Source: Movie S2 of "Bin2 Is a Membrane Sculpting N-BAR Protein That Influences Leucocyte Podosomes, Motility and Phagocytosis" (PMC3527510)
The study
The authors examine Bin2, a protein found in white blood cells with a predicted membrane-binding N-BAR domain at its N-terminus and a C-terminal tail. They study its structure, membrane binding, position in living cells and role in cell behaviour.

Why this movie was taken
It is one of a set comparing full-length Bin2 with parts of it. Live rat mast cells (RBL-2H3 line) were treated with siRNA against their own Bin2 and transiently express an siRNA-insensitive rat Bin2 fragment, the N-BAR domain only (amino acids 1-238), fused to EGFP. Green is this fusion protein; there is no other marker. Single panel, with parts of two touching cells or more in view. Cells were plated on a coated surface and imaged by spinning-disc confocal microscopy; the focal plane is not stated for this movie. One frame was acquired every second and playback is 10 frames per second; 368 frames, so about 6 min if every frame is kept. No clock or scale bar is visible.

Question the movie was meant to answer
Where in the cell is the N-BAR fragment found when the cell's own Bin2 is silenced, and how does its distribution behave over time?

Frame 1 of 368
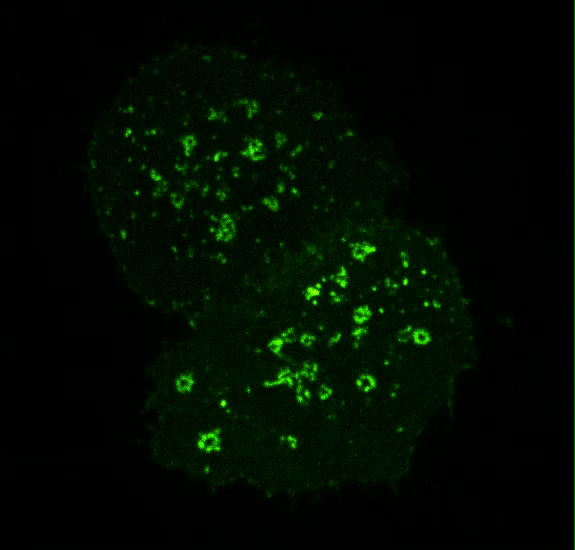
RBL-2H3 cells are mast-cell-like leucocytes that adhere, spread and secrete, which demands constant reshaping of the plasma membrane and internal membranes. N-BAR domains serve that work: they dimerise into a crescent that binds acidic membranes, inserts amphipathic helices, and senses or generates curvature. In full-length Bin2 the C-terminal tail probably adds partner binding. With endogenous Bin2 targeted by siRNA, this experiment asks whether the N-BAR module alone can find its sites, and whether it turns over there.

At the start, two touching, spread cells already concentrate N-BAR-EGFP at discrete sites above a weak diffuse pool, which is probably cytosolic plus some plasma membrane. The lower cell carries beaded rings with dark centres, irregular clusters and one short tubule-like extension; the upper cell has more small puncta and a few lacy patches. Ragged cell margins show little enrichment, so the fragment is not simply coating all membrane.

The hollow rings could be podosomes, adhesive structures in which membrane and adhesion proteins surround an actin core, or the coats of endosomes or vacuoles. The beading and the tubule fit curved membrane in either case. Without an actin or endosome marker, one frame cannot decide; lifetime and mobility may help.

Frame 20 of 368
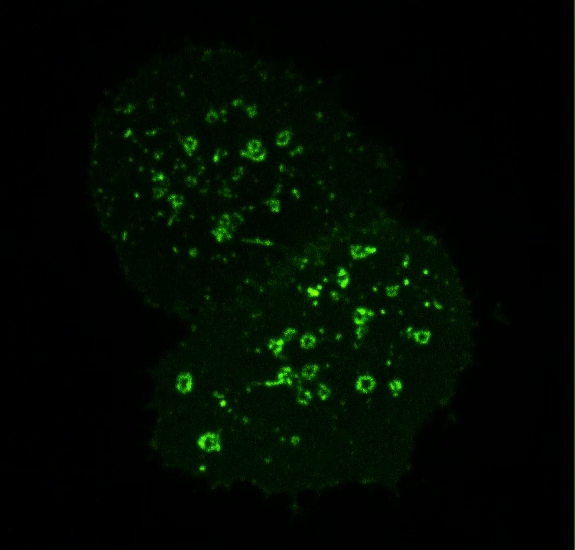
Over about 19 s the N-BAR fragment keeps its hold on anchored sites while rearranging within them. The large rings in the lower cell stay in place with open centres, although their beaded outlines shift. Freely trafficking endosomes would more likely have moved, so this leans modestly toward substrate-anchored structures such as podosomes, but tethered vacuoles remain possible.

Other sites are assembling: a small ring forms beside a large one in the lower cell where only weak puncta lay before, and two irregular patches in the upper cell resolve into rings. Elsewhere the large lacy patch in the upper cell loosens.

Near that patch, a straight N-BAR-labelled tubule appears within the last few seconds and lengthens. A motor pulling membrane along a microtubule, with the N-BAR crescent binding and stabilising the tube, could explain this, as could a tubule entering the focal plane. In the lower cell, a faint strand links a ring to the central cluster for about 16 s, then comes away at its cluster end and shortens toward the ring within about 3 s. The cluster's own tubule-like extension stays attached throughout, so tubules here differ in how long they last.

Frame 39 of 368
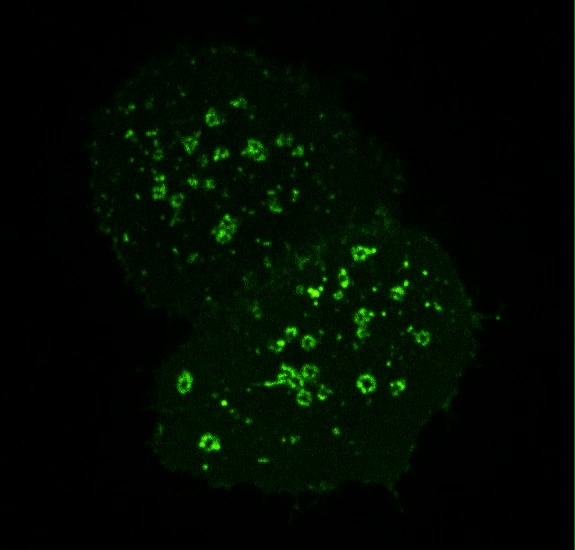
The N-BAR fragment labels some tubules for only seconds, while the rings and one tubule persist. In the upper cell, the tubule's labelled part reaches the lacy patch within about 3 s, stays joined for at least 6 s, then loses its patch-side end. It shortens toward a nearly fixed far tip until only faint dots remain. Scission at the neck followed by collapse would explain this, as would the fragment unbinding progressively or the membrane leaving focus.

In the lower cell, a strand starts beside a bright punctum near the flank ring and grows inward for about 6 s from a fixed outer end. It meets a small punctum at the tip of the cluster's tubule by frame 25, so that the two make one bent line for about 3 s, then separates and draws back toward its origin. Its growth toward the cluster suggests pulling along a track rather than extension of the cluster's own tubule, which stays attached before and after. A strand between neighbouring sites re-forms as a bent link and vanishes again within about 4 s.

The upper cell's patch has meanwhile tightened into a multi-holed rosette, although a nearby ring has broken into fragments. The large lower-cell rings remain in place, so the N-BAR domain alone supports both stable and remodelling assemblies, whose identity is still unresolved.

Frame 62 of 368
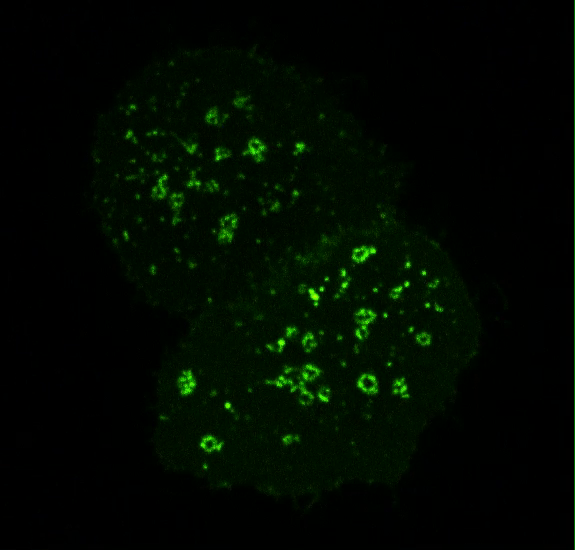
The N-BAR fragment's ring sites now remodel individually rather than in concert. At the lower cell's flank, a large ring that had stayed open fills in over about 8–12 s, becoming a multi-holed rosette at the same spot, while the large ring across the cell keeps its single hole beyond a minute. Such local conversion would fit a podosome core being subdivided by membrane and adhesion proteins, or a vacuole wall folding inward; neither is proven.

Disassembly is just as local. In the lower cell's cluster, the meshwork beside the tubule loosens into puncta as a small neighbouring ring sharpens, and a narrow ring nearer the upper cell breaks into a string of dots. Focus drift or bleaching would be unlikely to produce such opposite changes between neighbours.

Tubules differ in persistence. Beside the upper cell's lacy patch, the dots left by the lost tubule become a short rod again along the same line for about 8 s, which suggests a lasting track or an uncoated tube. Another tubule extends from a small patch by the end. The cluster's tubule loses its faint outer part by about frame 52 but keeps an attached stub.

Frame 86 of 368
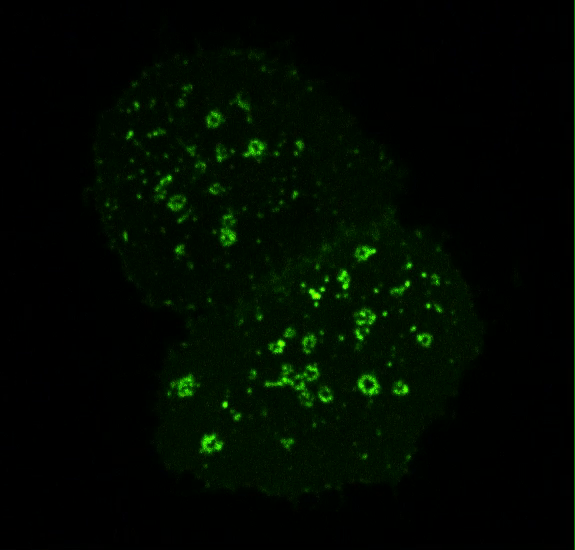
The N-BAR fragment is assembling new rings faster than it loses old ones, mostly where it already sat as puncta or loose patches. Near the contact between the cells, a string of puncta in the lower cell draws together into a narrow loop over about 8–12 s. A nearby crescent closes, a flank rosette resolves into a small ring, and two upper-cell patches open into clear rings. Assembly in place fits fragment recruitment around a local core or vacuole better than the arrival of preformed rings.

Loss remains local: in the upper cell's paired patch, one lobe loosens while its neighbour becomes a compact rosette. In the lower cell, the converted flank rosette frays, with puncta beside it, yet one large ring stays open past 80 s.

Some tubules last much longer than others. The ring cluster's tubule, present since the start, is still attached after 85 s and has become a smoother rod. In the upper cell, the small patch's fainter tubule waxes and wanes along one line but keeps a tail to the end, and a new rod begins beside one of the newly opened rings. Stable anchorage or membrane supply may explain which tubules persist.

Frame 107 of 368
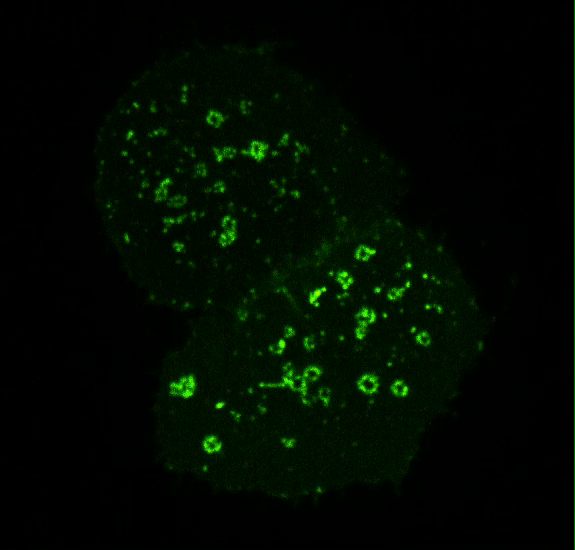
The N-BAR fragment moves its sites both ways between ragged or multi-holed forms and open rings, so the forms are probably interchangeable states of one assembly. Near the lower cell's free edge, a ragged rosette clears into a ring, and a small neighbour of the long-lived large ring also opens. The frayed flank rosette compacts again, so its fraying was not the start of loss. Meanwhile two rings in and near the central cluster shrink or dim, so recruitment and loss are still set locally.

Tubules behave in two ways. The cluster's tubule lengthens steadily and is still attached more than 100 s after the start. In the upper cell, a rod beside a ring extends by about frame 93 until it links two ring sites, then breaks into puncta, and a link between a patch and a ring retracts to a stub. At the cell contact, a bright spot sends a faint strand into the lower cell within about 3 s, and the strand is still clear at frame 107. Breakup into dots could reflect scission or patchy unbinding. Ring identity remains unresolved.

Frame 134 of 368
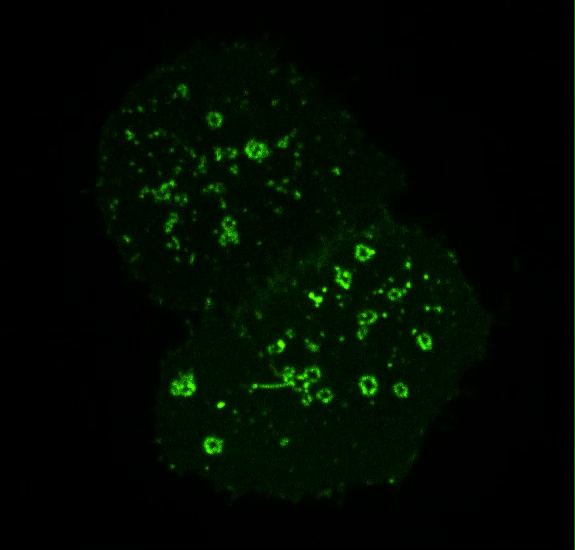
The N-BAR fragment now marks a tubule that bridges two anchored rings. Near the cell contact in the lower cell, a stub grows from one ring by frame 116. About 5 s later a straight tubule links it to the neighbouring ring, and the link lasts at least 4 s. By frame 129 it is gone, leaving a stub on the first ring while both rings persist. Tubulation can therefore occur without dismantling a ring. The link may be a pulled membrane tube that then severed or retracted, though loss of the fragment would look the same. A bridge alone does not prove membrane continuity. The faint strand from the cell contact lasts until about frame 117, then fades.

The cluster's tubule, attached since the start, lengthens until its tip meets a stationary punctum that was there before it, and may be anchored by it. A second, fainter strand also curves from that cluster.

Rings keep remodelling locally: a lobed rosette opens into an oval ring as its lower lobe dims, and a cluster-edge ring sharpens, while a small ring nearby collapses into fragments. The long-lived large ring stays open past two minutes.

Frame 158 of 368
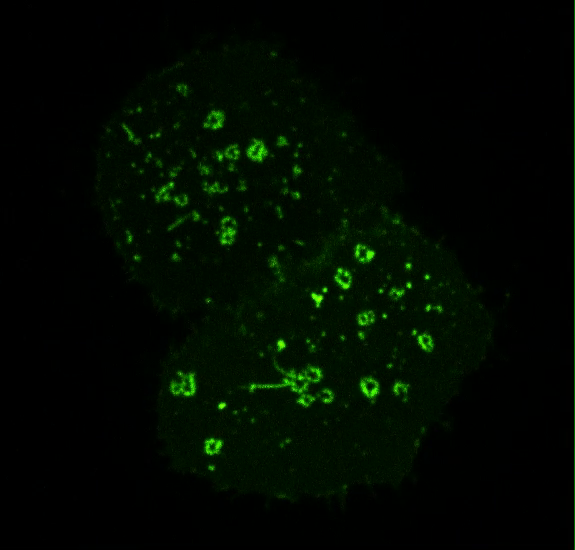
The N-BAR fragment's second tubule from the lower-cell cluster strengthens while a nearby small ring condenses. That ring loses its dimmer lobe and leaves a compact punctum by about frame 146; over the next 8 s the curved tubule becomes clearer and reaches, or nearly reaches, it. The punctum may be a tether or a membrane store feeding the tube, though their meeting may be only overlap. The straight tubule is still attached after more than 150 s and holds its tip at the stationary punctum for most of the interval, supporting a stabilised far end.

Elsewhere, tubules remain transient. In the upper cell one rod appears and goes within about 8 s, and another extends from a row of puncta and is gone 4 s later. A third, emerging from a ragged patch, lasts at least 8 s.

Ring assembly continues: the upper cell's paired patch resolves into two adjoining rings, and a new loose patch builds near the contact where little label lay before. Meanwhile a lower-cell oval ring becomes two-holed again, supporting interchangeable states.

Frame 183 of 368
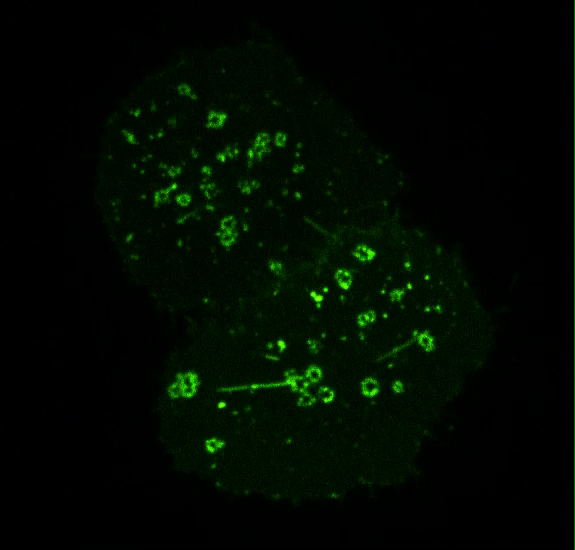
The N-BAR fragment now marks tubules extending steadily and then failing quickly. Near the contact, apparently in the upper cell, a straight tubule lengthens over about 13 s from a nearly fixed contact-side end, then shortens to almost nothing within about 5 s and at once begins to extend again by frame 183. Steady extension suits motor pulling or microtubule growth, and sudden loss suits detachment and recoil, though rapid unbinding is possible. In the lower cell, a new tubule grows inward from an edge ring, which stays open.

The cluster's straight tubule is now labelled well beyond the punctum where its tip had stopped. That punctum stays put mid-tube and was there before the tubule reached it, so it is probably a separate attachment or contact, with the fragment coating membrane further along. The curved tubule shrank to a stub within 4 s and vanished, so its strengthening was brief.

Rings keep remodelling: in the upper cell a single ring elongates into a multi-holed body beside a newly formed ring, and the loose patch near the contact compacts. The long-lived ring persists past three minutes.

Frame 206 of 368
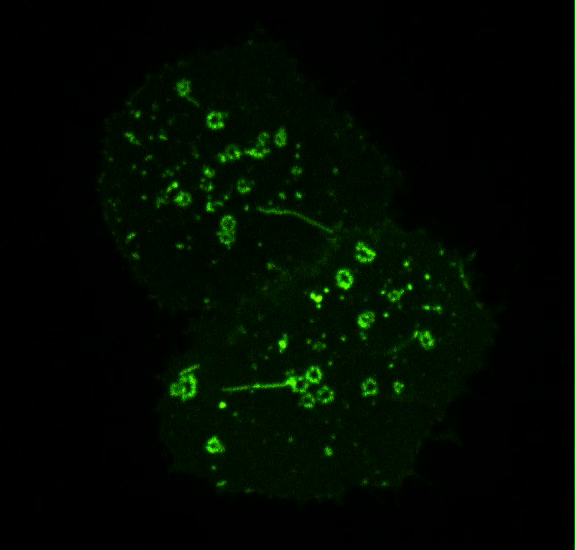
The N-BAR fragment re-forms a tubule along nearly the same path as the one that had just failed beside the cell contact. Its contact-side end stays fixed while its tip advances steadily for about 15 s, bending as it goes, pauses near a punctum in the upper cell, then draws back slightly by frame 206. The fixed base and repeated path suggest a lasting membrane source beside a curved microtubule, with motor pulling or microtubule growth supplying force, although label spreading along an existing tube is possible.

Other tubules are at different stages: the lower cell's edge-ring tubule lengthens, then fades while its ring stays open; the flank rosette sends out a rod within the last few seconds; and an upper-cell ring's tubule reaches or nearly reaches a neighbouring ring, then shortens. The cluster's tubule is still attached after more than 200 s.

Two loose upper-cell patches open into rings as the multi-holed body beside them flattens. The patch near the contact nearly disappears, so its compaction did not lead to a lasting ring.

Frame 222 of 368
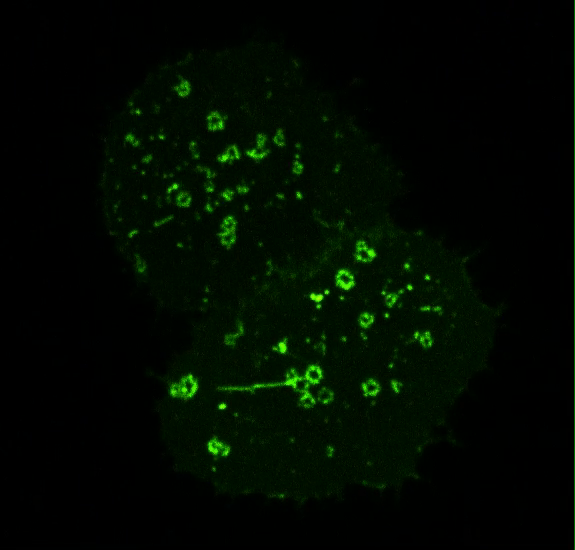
The N-BAR fragment is withdrawing from the re-formed tubule beside the cell contact, this time gradually. Its contact-side end stays nearly fixed while the inner tip draws back in steps over about 16 s along the same curve, and the remaining part dims to a trace. Progressive loss along the path suggests slow retraction into a base-side membrane source, or unbinding from the tip; the dimming favours some unbinding, though leaving focus could contribute. The previous tubule's loss within about 5 s fits abrupt detachment better, so tubes may fail in more than one way. The flank rosette's rod also disappears within 5 s, leaving the rosette in place. The cluster's tubule is still attached after 220 s.

Recruitment continues elsewhere: in the lower cell, near the contact's outer end, a faint haze condenses into a loose, partly hollow patch within about 11 s. The ring near the free edge becomes two-lobed, while in the upper cell one ring breaks into fragments and a small ring forms beside it.

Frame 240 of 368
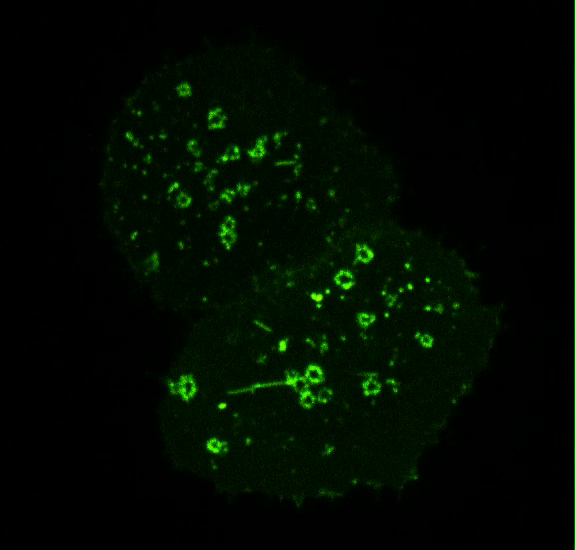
The N-BAR fragment is being lost from a site that never matured. In the lower cell, the partly hollow patch near the contact's outer end fades progressively over about 15 s and is gone by frame 240, so this recruitment, like the earlier patch by the contact, did not lead to a lasting ring. Established rings mostly simplify instead: a three-lobed one near the contact opens into a single ring, and the two-lobed one near the free edge dims on one side. Unstable loose sites probably lack a core or vacuole to organise around.

The cluster's tubule, attached since the start, shortens slightly in its outer segment and swings about the mid-tube node, supporting an attachment there. In the upper cell, a rod grows inward from a fixed outer end until it nearly touches a ring at frame 225, then shrinks back to dots at that outer end over about 5 s. Three new rods appear in the last few seconds, one beside a lower-cell ring that stays open. At the upper cell's flank, a hazy patch shifts inward by about a ring's width, through movement or uneven turnover, unlike the anchored rings.

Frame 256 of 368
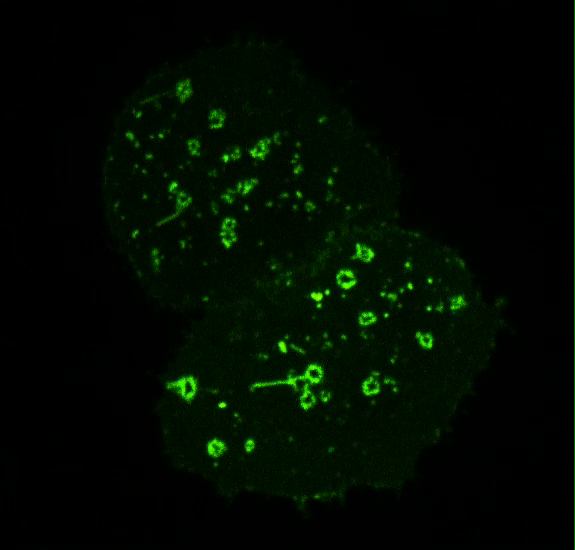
The N-BAR fragment abruptly loses the outer part of its longest-lived tubule. The cluster's tubule keeps its reach until about frame 253, then within 3 s ends at the mid-tube node, while the inner segment, attached since the start, stays in place. The node, a fixed punctum before the tubule reached it, is therefore probably an anchor or boundary that stopped recoil, severing or unbinding from spreading inward.

The three recent rods are lost by about frame 251, except for a short cap left on the lower-cell ring. One in the lower cell first extends to a bright punctum, then withdraws steadily toward its outer end from about 1 s later, so contact did not hold it. New tubules replace them: a faint one persists for at least 5 s beside an upper-cell ring. Another appears away from a different ring at frame 253, on the path of the rod lost there earlier, and grows inward until it joins that ring about 2 s later, so tubules can reach rings from outside rather than emerge from them. Both rings survive.

Recruitment also builds two sites from puncta in the lower cell: a rosette near the outer margin within about 8 s, and a small, partly hollow body near the free edge. The neighbouring two-lobed ring simplifies, while a small cluster ring fragments, so assembly and loss remain local.

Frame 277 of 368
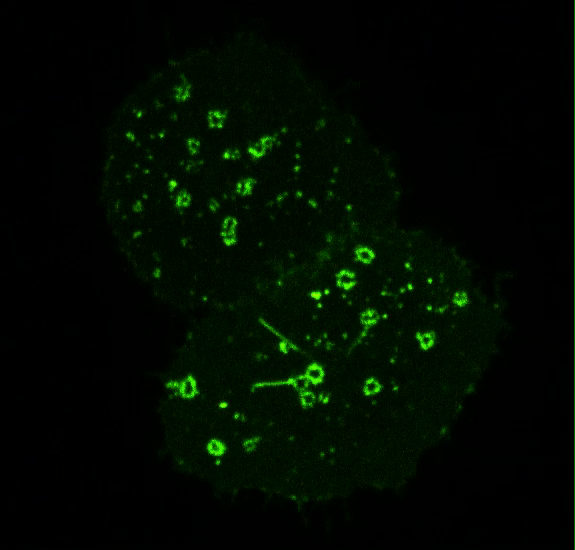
The N-BAR fragment now marks a tubule growing past a bright punctum instead of ending there. In the lower cell, a short segment appears away from the punctum by frame 263, on nearly the path of the rod that withdrew about 12 s earlier. Its outer end stays fixed while the other end reaches the punctum within about 4 s and passes it about 3 s later, then lengthens faintly toward the ring cluster. The shared path and outer end suggest a lasting membrane site there. Motor pulling or label spreading along an existing tube could explain the growth; the punctum may merely lie beside it.

The cluster's surviving straight segment, now more than 270 s old, still ends at its node, which strengthens the case for an anchor there. Other tubules remain brief: one retracts into a lower-cell ring within about 4 s, and an upper-cell rod grows from a punctum, then collapses toward it in 3 s. A beaded tubule starts from a lower-cell ring as that ring becomes multi-holed.

Rings keep remodelling: a tailed one near the contact rounds up and the outer-margin rosette compacts, but the small body near the free edge loosens.

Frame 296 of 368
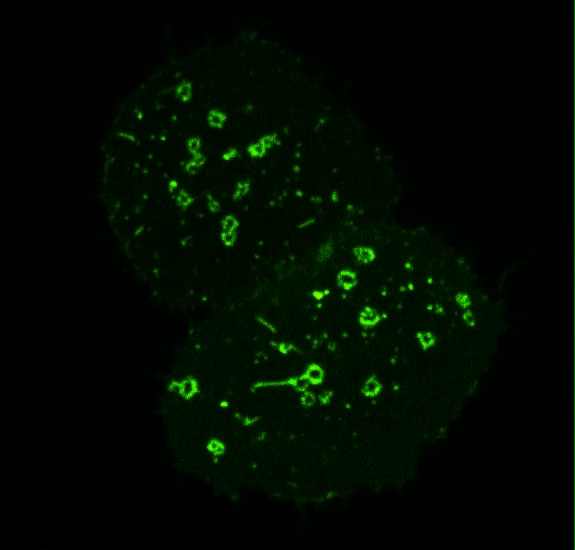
The N-BAR fragment is leaving several tubules while their anchor sites survive. The tubule that grew past the lower-cell punctum keeps its length until about frame 290, then loses its middle within 6 s, leaving a remnant at its fixed outer end and short tails on the punctum. The tails suggest that the punctum was probably attached to it, not merely beside it; scission or patchy unbinding could open the gap. The beaded tubule briefly shows a second strand, then shortens into its ring over about 10 s. That ring's tubule-side rim thickens, as returning membrane or fragment would produce.

In the upper cell, a rod extends inward from a fixed contact-side end for about 7 s, then collapses toward it within 3 s, again slow growth and fast failure. The cluster's tubule is still attached after more than 290 s.

Recruitment continues: upper-cell puncta become a multi-holed rosette touching a ring, a ragged patch opens, and the elongated body resolves into two holes. The small body near the lower cell's free edge is lost.

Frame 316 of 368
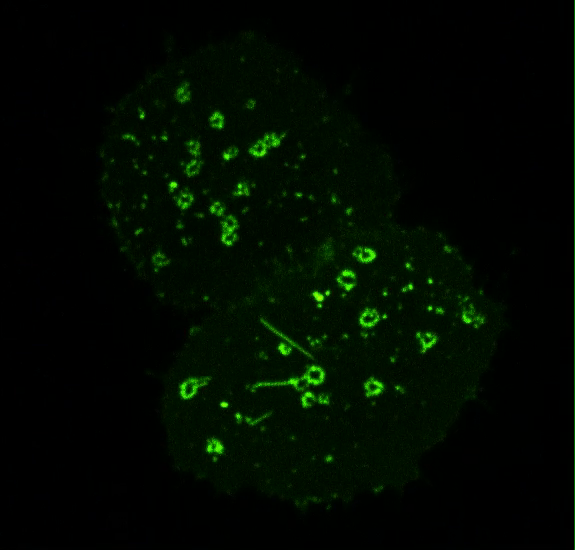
The N-BAR fragment refills the tubule whose middle had just been lost, along the same path. Its outer segment never disappears: it reaches the punctum again by about frame 300, a gap reopens at frames 305–309, and from frame 310 it grows past the punctum to become one straight rod ending near the ring cluster by frame 316. The punctum meanwhile throws out two tails, one outward and one toward the cluster, and loses both. Repeated opening and closing at one point suits a tube too sparsely coated to see, or renewed pulling along one track. The punctum now sits beside the rod, so it may have detached or merely been adjacent.

Two open lower-cell rings send tubules inward. The edge ring, which had fed a tubule more than a minute earlier, extends one at frame 308 and loses it by frame 315. The left flank ring drops its outward lobe by frame 309, then starts a tubule within the last 3 s. One ring can therefore supply successive tubes. A rod from nearby puncta also collapses and re-forms. The cluster's tubule is still attached after more than 310 s.

Assembly and loss stay local: a loose, partly hollow patch forms at the upper cell's flank, while the lower cell's paired rosettes at the outer margin loosen into puncta.

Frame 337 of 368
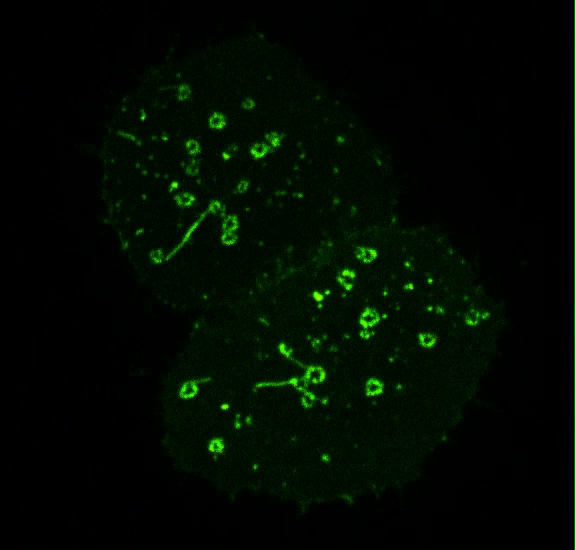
The N-BAR fragment now marks a tubule running between two upper-cell ring sites. A rod appears beside the recently formed flank patch by frame 319; its patch-side end stays nearly fixed while the other advances for about 18 s and reaches, or nearly reaches, a small inner ring. A shorter strand runs parallel to it from about frame 323, extends to near the same inner ring, then shrinks back outward by about frame 333. The patch tightens into a small ring meanwhile, so tubulation and ring assembly can proceed side by side. Motor pulling or microtubule growth fits this steady advance, though contact does not prove fusion.

In the lower cell, the refilled tubule shortens from its cluster-side end, then separates from the punctum and dwindles to a short remnant at its outer end. The punctum grows its own tail, which joins or overlaps the large cluster ring by frame 337, reviving the case that it is a membrane store or tether. The left flank ring's tubule lengthens until about frame 323, then gradually shortens to a stub while the ring stays open. The cluster's tubule is still attached after more than 330 s.

Several rosettes open into rings, including one of the loosened outer-margin pair, so loosening was again reversible.

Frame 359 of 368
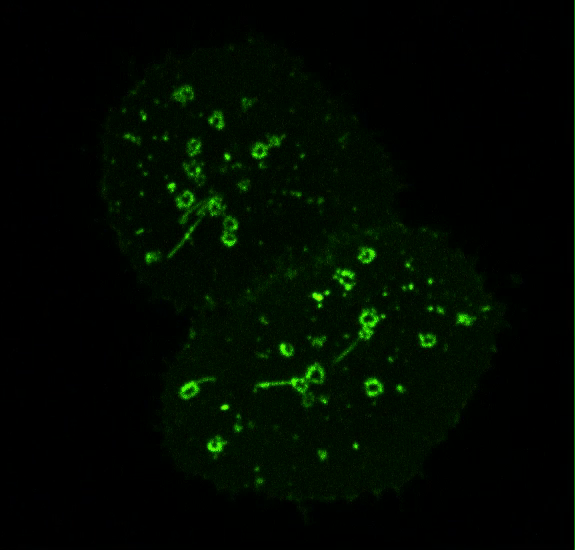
The N-BAR fragment converts a tubulating punctum into a ring. In the lower cell, the punctum's tail leaves the cluster ring within about 4 s and shortens over the next 10 s, while the punctum becomes a crescent and then a small ring by frame 359. Punctum, tubule and ring are therefore probably states of one membrane site. Withdrawing membrane may supply the ring, although fragment exchange with the cytosol could do the same.

In the upper cell, the long tubule keeps its span for over 20 s as its flank ring loosens into a patch. A second strand reappears beside it at frame 341, grows inward to the inner ring within about 6 s, then doubles into parallel strands. This repeats the strand lost about 8 s earlier and suggests several tubes converging on one site, perhaps along bundled microtubules.

In the lower cell, a small body beside a ring that opened only about a minute ago sends out a tubule that shortens, then extends further by frame 359. The left flank ring's tubule lengthens again by frame 347 and stays attached. The cluster's tubule is still attached after more than 350 s as its basal node opens into a small ring and an adjacent ring dims.

